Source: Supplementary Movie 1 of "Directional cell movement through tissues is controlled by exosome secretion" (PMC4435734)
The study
The authors film human HT1080 fibrosarcoma cells in the chorioallantoic membrane (CAM) of living chick embryos kept outside the shell, and test what secretion from late endosomes and lysosomes does in cell migration.

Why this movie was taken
It compares three GFP-expressing lines injected intravenously into the embryo. Top left: Sc, scrambled shRNA control. Bottom left: Syt7-KD, knockdown of Synaptotagmin-7, which controls fusion of these compartments with the plasma membrane. Bottom right: Rab27a-KD, knockdown of Rab27a, which controls docking of multivesicular endosomes there. Top right is empty. GFP fluorescence (bright, grayscale) marks the tumour cells; coloured overlay lines are tracks of representative cells, the colours only telling tracks apart. Imaging was at 10x, starting about 24 h after injection, every 15 min for 16 h by the caption (the file has 60 frames, slightly fewer than expected). No clock or scale bar is visible.

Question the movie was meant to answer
How do cells of each line move within the CAM, in speed, distance and direction?

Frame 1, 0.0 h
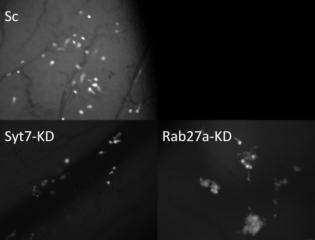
Human HT1080 fibrosarcoma cells, marked by GFP, have been carried by the blood into the chick chorioallantoic membrane, a thin sheet of collagen-rich stroma with a dense capillary bed and larger vessels. In earlier CAM work, injected cells lodge in capillaries, and many cross the vessel wall within about a day, then crawl through the stroma. Crawling needs actin-driven protrusion, adhesion to matrix and rear retraction. Late endosomes may support it by releasing exosomes and other cargo, such as adhesion proteins, outside the cell. Rab27a docks these compartments at the plasma membrane, and Syt7, a calcium sensor, promotes their fusion, so the two knockdowns hit successive steps of one route.

At this start, control cells lie mostly singly, some round and some elongated, among branching vessels that appear dark, probably because blood absorbs light. Syt7-KD cells form small groups and short rows, many beside or over a broad dark band that is probably a large vessel. Rab27a-KD cells sit largely in compact clumps, one of them large. That clumping could reflect poor dispersal, but also aggregated arrival or local growth. At this resolution I cannot tell which cells have left the vessels, and one frame says nothing yet about speed or direction.

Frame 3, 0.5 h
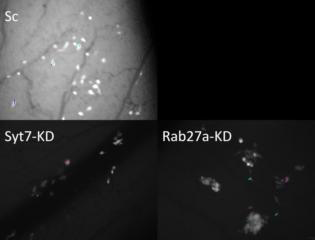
Over this half hour the cells mostly change shape and hardly travel. In the control line nearly all cells keep their places relative to the vessel branches; both shift slightly together, so that motion is the membrane moving, not crawling. One control cell in the open stroma between vessels goes from round to drawn out, as expected if actin-driven protrusion is extending one end while the rear stays attached, though focus could contribute. The brighter background and sharper vessels there probably reflect illumination or focus, so they do not show higher GFP expression.

The knockdown cells also remodel: a Syt7-KD cell at the end of a short row lengthens, while a Rab27a-KD cell above the upper clump loses its thin tail and rounds up, perhaps by retracting it. The Rab27a-KD clumps stay intact. Shape change therefore seems to persist in all three lines, but the tracks are still too short to compare speed or direction.

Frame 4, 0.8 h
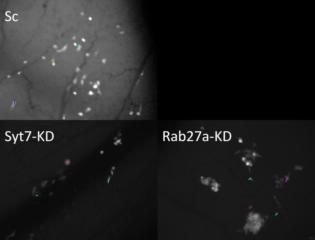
Some control cells now polarise and begin short movements, while most hold their places against the vessel branches. The drawn-out cell in the open stroma now resolves into two touching bodies, a bright one that stays put and a dimmer one at its former tip. The bright body has dimmed relative to its neighbours since the start, so the original spot probably held the signal of both. A division would do this, but so would a second cell sliding out from behind the first, and a single stretched cell is still possible. Another control cell lengthens alongside the central vessel, perhaps guided by the vessel wall or by aligned matrix around it, and one of a pair at the outer edge of the field shifts relative to its partner. The background there has dimmed again, supporting illumination or focus as the cause of the earlier brightening; faint streaks now visible along vessels may therefore be unmasked cells, not new arrivals.

In the Syt7-KD line, the end cell of the short row stays elongated near its neighbours. The Rab27a-KD clumps remain compact, with only small changes among nearby single cells. This is still too brief to rank the lines by speed.

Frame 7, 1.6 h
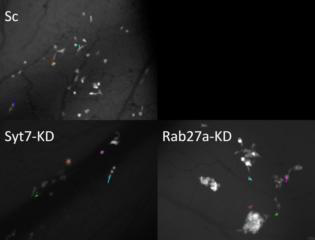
Several control cells now extend clear processes, and a few begin to travel. In the open stroma, the dimmer of the two bodies pulls clear of the bright one and moves, drawn out thin, toward the curved cell nearby, while the bright one stays put. They are therefore two separate cells by now, either daughters of one division or neighbours that first overlapped. In the dense group beside the central vessel, a round cell draws out sideways over successive frames until it meets or overlaps a neighbour, and a cell far from the group becomes a narrow spindle. Gradual lengthening over half an hour or more fits actin-driven protrusion with the rear still anchored. The tracked cell at the outer side of the field also draws out away from its starting point. Another cell closes on its neighbour along a vessel, but whether it crawls inside or outside the wall is unresolved.

The Syt7-KD cells mostly stay in place, although the upper group reshapes into a broader form. Rab27a-KD clumps also remain, while thin cells near the clumps change shape; their brightening accompanies the background, so it does not show growth. Protrusion thus continues in all lines, with net travel so far clearest in the control.

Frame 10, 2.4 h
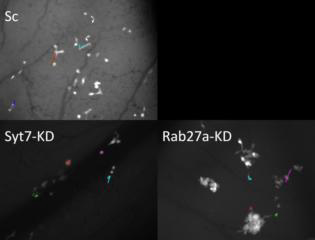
Control cells are now translating some of their protrusion into travel. The tracked cell in the upper cluster stretches away from its round neighbour toward the central vessel and its track lengthens along that axis, as expected if the front grips matrix and pulls the body forward. In the open stroma, the dim cell that left the bright round one reaches the curved cell and forms a T with it, and its track now spans the gap; the bright cell still stays put. What looked like a thin process there was thus the body of a moving cell. Near the edge of the field, a rounded cell draws out into a rod by 2.4 h, and two cells higher up bend into hooks, probably steering around obstacles or fibres.

One Rab27a-KD cell also makes an early displacement toward its neighbour, then nearly stops, so my earlier impression that travel was clearest in the control needs tempering. The large clump keeps its place, while a thin process reaches toward a tracked cell beside it. The upper Syt7-KD group spreads into separate lobes, but tracked cells there mostly shift locally. Losing either protein clearly does not abolish shape change; persistence may be what differs.

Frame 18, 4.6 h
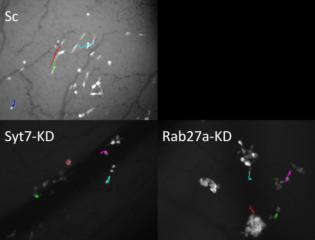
Control cells are switching more widely from rounded to spindle form, and several now move persistently. The bright round cell that had stayed put below the T-shaped pair elongates from about 3.5 h and heads away from the pair, while the track of the cell it separated from lengthens the opposite way, so the line shares an axis but no single direction. Near the central vessel, rounded cells stretch into nearly parallel spindles by 4.3 h, and one tracked cell turns. The shared axis suggests contact guidance by aligned matrix or capillaries, as seen with collagen elsewhere; travel inside capillaries remains possible.

Knockdown cells still move, but mostly over shorter paths. One Syt7-KD cell shifts sideways, then partly doubles back, while another barely leaves its starting point. Rab27a-KD cells make short moves near the clumps, some toward them. Two clumps stay put; the large one begins to shift, by about half a cell width, away from them. This fits protrusion without sustained advance, perhaps because too little adhesive cargo is secreted to stabilise the front, though the clumping and different vessel surroundings could also limit travel.

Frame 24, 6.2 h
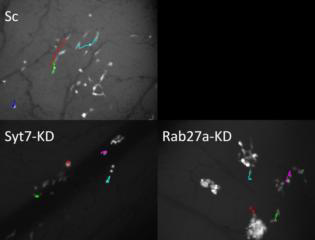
Control cells keep alternating between stretching and rounding, and some turn the stretch into separation. In the dense group beside the central vessel, one cell draws out into a spindle from about 4.9 h and by 6.2 h lies apart from the ring-like group it came from, as expected when the rear detaches after the front has gripped. The parallel spindles nearby instead shorten into compact cells, and near the edge of the field a bright cell rounds up as the thin link to its dimmer neighbour breaks, probably by retraction; rounding before division is possible, but no division is visible. Two of the longer tracks keep extending along curved paths, and a cell beside the vessel branch shifts outward along it, which supports guidance by vessels or matrix without showing which side of the wall it occupies.

In the upper Syt7-KD group, cells elongate and interlace near 6 h, yet tracked cells hardly advance. Rab27a-KD cells rework processes around the upper clump. The large clump slides further as a unit, at least another half cell width relative to the other two, and the small tracked cell above it moves the same way. Part of that track is therefore probably shared displacement, perhaps local stretching of the tissue, and not crawling.

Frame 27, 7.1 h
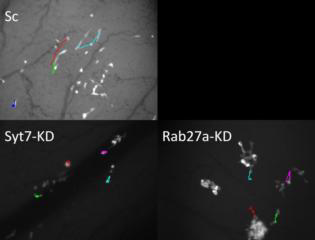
Control cells are mainly rearranging contacts and shape in this interval rather than travelling far. The spindle beside the ring-like group resolves into a row of separate bright bodies by 6.8 h. It was therefore probably several cells aligned end to end, not the single cell I described; a beaded or fragmenting cell remains possible, and I see nothing that establishes division. The ring opens on one side, as expected if a process retracts or a contact lets go.

The bright control cell near the edge of the field draws out again toward its dimmer neighbour, which fits renewed protrusion and makes rounding before division unlikely. Another cell lengthens toward the tracked cell below it, while the longer tracks gain little, so movement looks intermittent.

The upper Syt7-KD group shortens into compact lobes and one tracked cell stays stretched almost in place. The middle cell of the short Syt7-KD row loses about two thirds of its GFP signal between 6.5 and 7.1 h without moving, while the cell beside it stays bright. Leakage of GFP from a dying cell would do this, as would that cell leaving focus. Rab27a-KD cells adjust processes around the upper clump, and the large clump shifts only marginally further. Both knockdowns still remodel with little net advance, though over this pause the control hardly outpaces them.

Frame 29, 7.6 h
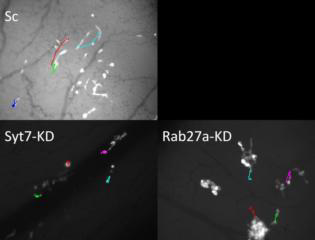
Control cells are again changing shape faster than they travel. The cell at the head of the long curved track pushes beyond its earlier front and bends sharply, so it is probably steering, perhaps along a different fibre or small vessel. The tracked cell at the outer side of the field also draws out away from its path, as expected if protrusion precedes body movement.

Beside the ring-like group, the row of bright bodies merges by 7.3 h and gathers into a compact body with a smaller neighbour by 7.6 h. My inference of several aligned cells therefore looks less secure: a beaded, stretched cell pulling itself together fits as well, though cells clustering or overlapping could look the same.

The upper Syt7-KD group stretches into a chain along the large vessel, but tracked cells there barely move. In the Rab27a-KD line, a process on the upper clump thins while all clumps stay put. Protrusion thus still works without these proteins, with little net advance here.

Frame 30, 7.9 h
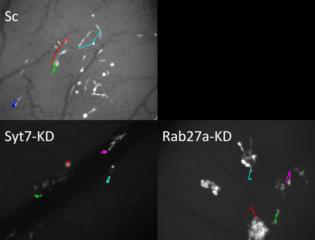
Control cells keep remodelling over this quarter hour, and two untracked ones are crawling as they stretch. A compact cell beside the central vessel draws out into a short rod while its body advances about half a cell width along the vessel. A small cell across that vessel lengthens as a thin bar and also moves, away from the vessel. Lengthening together with displacement is what a gripping front produces, so these cells are not merely stretching against an anchored rear. Meanwhile the compact body beside the ring-like group rounds further, next to a small curved neighbour. That fits continued contraction of a stretched cell, though cells gathering together remain possible. The group's opened form still sends out a long process. Its thinner look partly follows the general dimming of that field, so it does not by itself show retraction.

The long curved track gains no ground beyond its sharp bend, suggesting a pause after the turn.

In the upper Syt7-KD group, the lower lobe sends a narrow extension down to the nearby tracked cell, which holds its place; protrusion toward a neighbour still works there. Rab27a-KD cells and clumps scarcely change. So short a pause in the tracked cells cannot separate the lines by speed.

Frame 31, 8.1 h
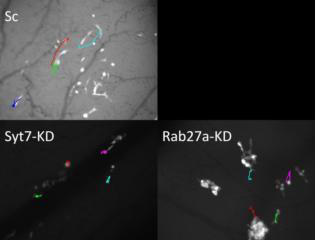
Control cells keep crawling beside the central vessel over this quarter hour, although the longer tracks hardly advance. The short rod stays drawn out and moves on by another half cell width along the vessel, nearing a bright cell ahead of it. The thin bar across the vessel shortens, yet its body again lies about half a cell width farther from the vessel. Shortening after displacement is what a crawling cell does when its rear lets go, so the stretching at 7.9 h was a step toward travel. The pair beside the curved vessel-side track also becomes rounder; rear contraction would explain this, but a focus change accompanying the brighter background could add to it.

A third control cell is converting protrusion into movement: at the outer side of the field, the track now runs into the process drawn out earlier, toward a nearby vessel branch, as expected if the body follows its front. This reverses its small early shift the other way. The ring-like group becomes a more continuous angular outline, from stretching or closer contact.

Syt7-KD cells and Rab27a-KD clumps hold their places; only the dim Rab27a-KD cells beside the clumps change shape slightly.

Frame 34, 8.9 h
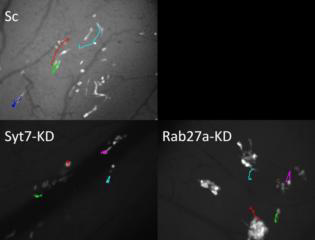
Control cells swing back to stretching, and the crawling seen at 8.1 h slows. Near the edge of the field, the bright cell keeps its round body until 8.4 h, then draws out by 8.7 h along the axis it shares with its dimmer neighbour, as expected if the front pulls against a still-anchored rear. The rod beside the central vessel and the small cell across it gain a last half cell width by about 8.4 h, then stop, and the outer tracked cell also halts short of its vessel branch. The round cell at the start of one dense track becomes a narrow form. Adhesions thus support short bouts of travel between longer spells of reshaping in place.

The compact body beside the ring-like group separates into two or three small bright bodies by 8.7 h. Rounding followed by separation could be division, but its earlier beaded form makes regrouping cells or a beading cell just as plausible. An isolated round cell farther out fades progressively while nearby cells stay bright; it may have flattened, left focus or died.

In the upper Syt7-KD chain, the narrow body that reached the tracked cell separates from the lobe it came from. Rab27a-KD clumps stay put. Tracks in all three lines barely lengthen.

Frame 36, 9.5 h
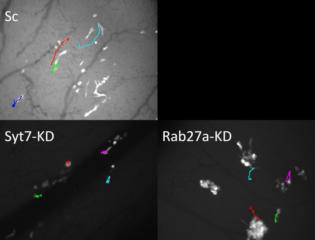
Control cells are remaking contacts within the dense group rather than dispersing. The small bright bodies beside the angular outline draw closer to it by 9.2 h and form a continuous beaded arm with it by 9.5 h. Cells extending and touching again would do this, as would one stretched cell whose thin stretches refill. This rejoining further weakens division as the reason for the earlier separation, though the brighter background may help reveal thin links.

Beside the central vessel, a dim elongated cell shortens into a compact body next to the bright pair, as expected if its ends retract or lose grip. The bright cell near the edge of the field stays stretched, with a faint body bridging the gap toward the angular group, so its extension has now lasted for about an hour.

The tracks gain almost nothing in any line. Syt7-KD cells and Rab27a-KD clumps hold position, so this interval adds no evidence for a difference in speed.

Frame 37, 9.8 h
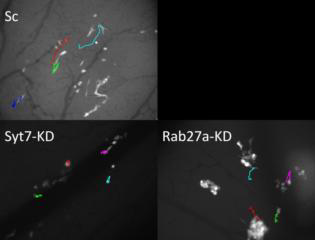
Control cells are now holding stretched, end-to-end contacts instead of travelling. The angular group, the faint bridging body and the bright cell near the edge of the field form an almost continuous winding chain. The beaded arm and the bridge persist although the background has dimmed, so brighter illumination alone does not explain the thin links I noted at 9.5 h. The edge cell thins toward the bridge while its brightest part sits at the far end, as expected if it keeps a tail or protrusion anchored there and its body stays put. The chain's bends could follow a capillary or collagen fibre, but no vessel is visible along it, and I cannot tell where one cell ends and the next begins.

Along the central vessel, one short rod becomes more compact, consistent with brief retraction.

Tracks in all three lines gain essentially nothing. Syt7-KD cells and Rab27a-KD clumps hold position; the diffuse glow beside the outer Rab27a-KD cells has no cell outline and is probably out-of-focus light, so it is not evidence of new cells.

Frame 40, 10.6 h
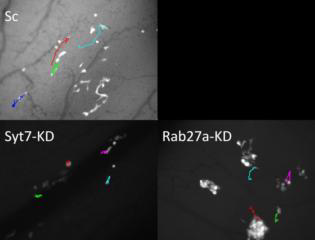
Control cells are mostly probing and pulling in place, while one resumes travel. Beside the central vessel, the upper cell of the compact pair stays round until 10.0 h, then sends a process sideways toward the neighbouring thin rod by 10.3 h and keeps it at 10.6 h, while the rod shortens from its far end. A quarter hour is fast enough for actin-driven extension; the rod probably retracts, though whether the two touch is unclear. At the inner end of the winding chain, the tip forks and then turns sideways, as if competing protrusions are testing directions, while the chain's bends and edge-cell anchor persist. The bright cell between the two dense tracks extends a curved process at 10.0 h, but has withdrawn it by 10.3 h, so that attempt probably failed to gain lasting grip. The outer tracked cell, halted since about 8.1 h, advances again by a little over half a cell width and its front meets the vessel branch.

Syt7-KD cells and Rab27a-KD clumps hold position. The Rab27a-KD glow vanishes by 10.0 h without moving any cells, supporting stray light. The knockdowns are quieter in shape here, and this one advance is the only travel among the tracked cells.

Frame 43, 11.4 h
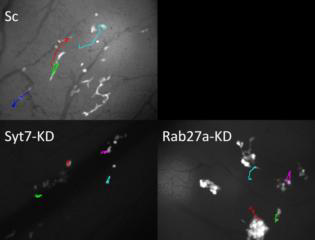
Control cells are elongating again, and this time several keep their stretch long enough to suggest firmer grip at the front. The round cell at the outer end of a dense track tapers by 10.8 h and reaches steadily farther out through 11.4 h. The outer tracked cell continues the advance it resumed before 10.6 h, gaining about one cell width, and by 11.1 h its front lies over the nearby vessel branch; it has kept one direction through two bouts of crawling. Far from the group, a round cell becomes a faint spindle by 11.1 h, lying along a small vessel, which again suggests guidance.

The winding chain thins and sprouts side processes at its outer bend, while its far end stays anchored, so protrusions are probably competing rather than driving one advance. Beside the central vessel, two compact bodies draw out into a branched form by 11.1 h, while a thin neighbour rounds up.

Syt7-KD cells and Rab27a-KD clumps hold position, apart from slight thinning of processes on the upper Rab27a-KD clump. The contrast here is mainly in sustained elongation, with real travel in one control track.

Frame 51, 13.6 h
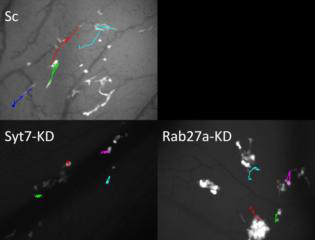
Several control cells are now turning held stretch into travel. The cell at the head of the long bent track flattens into a spindle by 12.2 h, and its track then runs on steadily along a new, nearly straight line. A second track, stalled for hours, lengthens from about 12.7 h toward the same upper cluster. Steady gain over an hour or more fits a front whose adhesions hold while the rear releases. The outer tracked cell pushes its front across the vessel branch without turning along it, so this small vessel is not its guide. The tapered cell also reaches farther. The bright spindle behind it rounds up by 13.3 h and crawls after it, covering about two cell widths to the start of that track, so two neighbours use the same path in turn.

The winding chain rearranges at its inner end: a compact body rounds up at the tip by 13.3 h, and the branched form beside the central vessel reaches toward it, though contact could be overlap.

Rab27a-KD clumps hold position; one cell beside the upper clump gains only a little curved path. Tracked Syt7-KD cells barely move, and a small untracked one dims, perhaps leaving focus. The travel difference, small at 11.4 h, is now clearer, probably from persistence, since the knockdowns still reshape.

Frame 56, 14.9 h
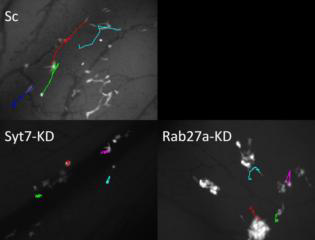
Control cells are still converting stretch into travel, now in three separate tracks. The tapered cell advances a little at each step along a nearly straight line and by 14.9 h has gathered into a compact body at its front. This is what a crawling cell does when its rear finally releases, and it confirms that the earlier reach was not just protrusion. Two other tracks also lengthen, one toward the upper cluster and one out past it along the same line, showing persistence in different directions.

The bright cell that followed the tapered one stops at the start of its track by about 14.1 h and sends thin processes sideways, one toward the isolated cell across the stroma, without its body moving. At the outer bend of the winding chain, a side process thickens into a small separate body by 14.4 h and draws away by 14.9 h, as expected if a cell leads with a protrusion and then frees its rear. The chain's inner tip and the branched form redraw into a bar, probably through changing contacts.

One Rab27a-KD cell lengthens beside the outer track and a faint process appears on the middle clump, but its clumps hold position. A tracked Syt7-KD cell forks slightly in place. The knockdowns still protrude, so sustained advance remains the clearest difference.

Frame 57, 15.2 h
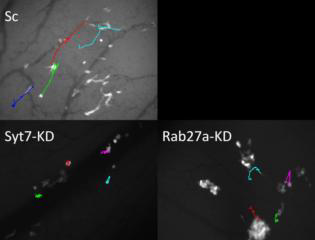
Control cells are letting go of contacts more than travelling in this quarter hour. At the outer end of the bar beside the central vessel, a short arm becomes a separate small body, and the link from the bar to the winding chain nearly vanishes. The chain's middle also thins, while the edge cell's forked end becomes a smooth rod. Retraction of processes and loss of cell contact would do this, though the brighter background makes thin links harder to see. The bar is therefore probably several touching cells, not one.

The tapered cell, now compact, gains only a sliver of ground, and the other long tracks add almost nothing, so the recent advance has slowed. The bright cell behind it seems to shorten its sideways process without moving its body, probably another failed probe.

Tracked Syt7-KD cells and the Rab27a-KD clumps hold position, and the faint process on the middle clump fades. This interval adds nothing to the difference in travel already built up.

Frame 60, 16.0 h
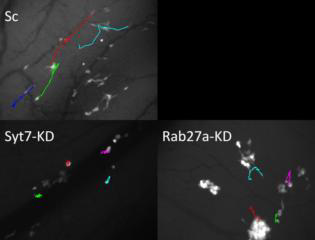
Control cells resume travelling, so the slowing I noted at 15.2 h was only a pause. Two upper tracks extend step by step along their existing lines, and the previously tapered cell advances again, becoming drawn out along its path. Continued advance along one axis fits a front that keeps its polarity and grip while the rear releases. The small untracked cell that left the outer bend of the winding chain moves steadily on, by about one and a half cell widths in this interval.

What remains of the chain redraws into a thin, forked form, and by 16.0 h the edge rod narrows into two bodies. Separating cells or a beaded cell could explain this; the dimmer background may hide a link, and division is not established.

Syt7-KD cells and Rab27a-KD clumps hold position, with only a sliver of gain near the upper clump. Over the whole movie, control cells travel farther, intermittently and in several directions, whereas both knockdowns reshape with little net advance; the largest Rab27a-KD clump shifted once as a unit, which is not crawling. Impaired secretion that weakens persistence is a plausible cause, but clumping, vessel surroundings and the choice of tracks could contribute.

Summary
HT1080 cells crawl by coupling actin-driven protrusion, front adhesion and rear release. Rab27a docks late endosomes at the plasma membrane, and its knockdown cuts small-vesicle release from HT1080 cells (PMC7190671); Syt7 regulates fusion, so either knockdown could deprive the front of secreted adhesive cargo. Control cells lay mostly singly at 0 h, stretched by 1.6 h, and several were travelling by 4.6 h. Two of them came from what was one bright spot at 0 h and later travelled in opposite directions; division and initial overlap both fit. From about 6 to 12 h control travel was patchy. Two tracked cells nearly stalled, while another reversed and crawled to a vessel branch in two bouts, and two untracked cells beside the central vessel crawled about two cell widths before 8.7 h. From about 12 h the stalled cells advanced again, with a brief pause at 15.2 h. Syt7-KD cells reshaped beside the large vessel but barely left their starting points. Rab27a-KD clumps stayed compact; two kept their places and the large one slid about a cell width as a unit before 7.1 h, while cells beside them made short, curved or reversing moves. Protrusion therefore survives both knockdowns; what they seem to lose is sustained advance.

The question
Partly answered. Tracked control cells end roughly 5 to 12 rounded-cell widths from their starts, Rab27a-KD cells within about three and Syt7-KD cells within about two, so control cells go several times farther and faster on average, in stop-and-go bouts. They share no direction: at 16.0 h one track leads up past the upper cluster, one bends sharply and runs outward, one leads the opposite way, and one ends at a vessel branch. One Rab27a-KD path partly reflects the sliding clump and one arcs around. The companion movie shows the same ranking, with its Rab27a-KD cells mostly single, so clumping is not needed for short travel. The 4.6 h frame shows the early difference and 16.0 h the clearest contrast. Missing scale, few selected tracks and differing vessel surroundings prevent true speeds and a causal conclusion. Nor does the movie measure secretion; in mouse fibroblasts, losing Syt7 leaves lysosome exocytosis intact and relaxes limits on the fusion pore (PMC439782).

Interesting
Control pauses overlap most at about 8.7 to 9.8 h, but cells stop and restart at different times. Local obstacles, contacts or loss of grip therefore seem likelier than one shared change in temperature or embryo physiology, though a shared change could add. I am confident that the pauses are staggered, unsure of the cause. Tracking every cell in many embryos with temperature logging would test it.

Control cells form a winding chain by 9.8 h that later breaks up, and a cell leaves its outer bend after 14 h. Cells might follow a neighbour's trail, or a hidden capillary or fibre might confine them. Around 13 h a bright cell also crawls to the start of a neighbour's track. HT1080 cells do follow deposited exosome trails elsewhere (PMC7190671), but no trail is labelled here. Mixed-colour cells, labelled endothelium and collagen imaging would separate these.

Rab27a-KD cells remain in compact clumps for 16 h, unlike most control cells here. They could disperse poorly, arrive aggregated or be trapped in vessels; the mostly single cells of the companion movie argue against clumping as a fixed result of the knockdown. Persistence is certain, cause unknown. Co-injecting differently coloured control and knockdown cells, imaging from injection with labelled vessels, and rescuing Rab27a would help.

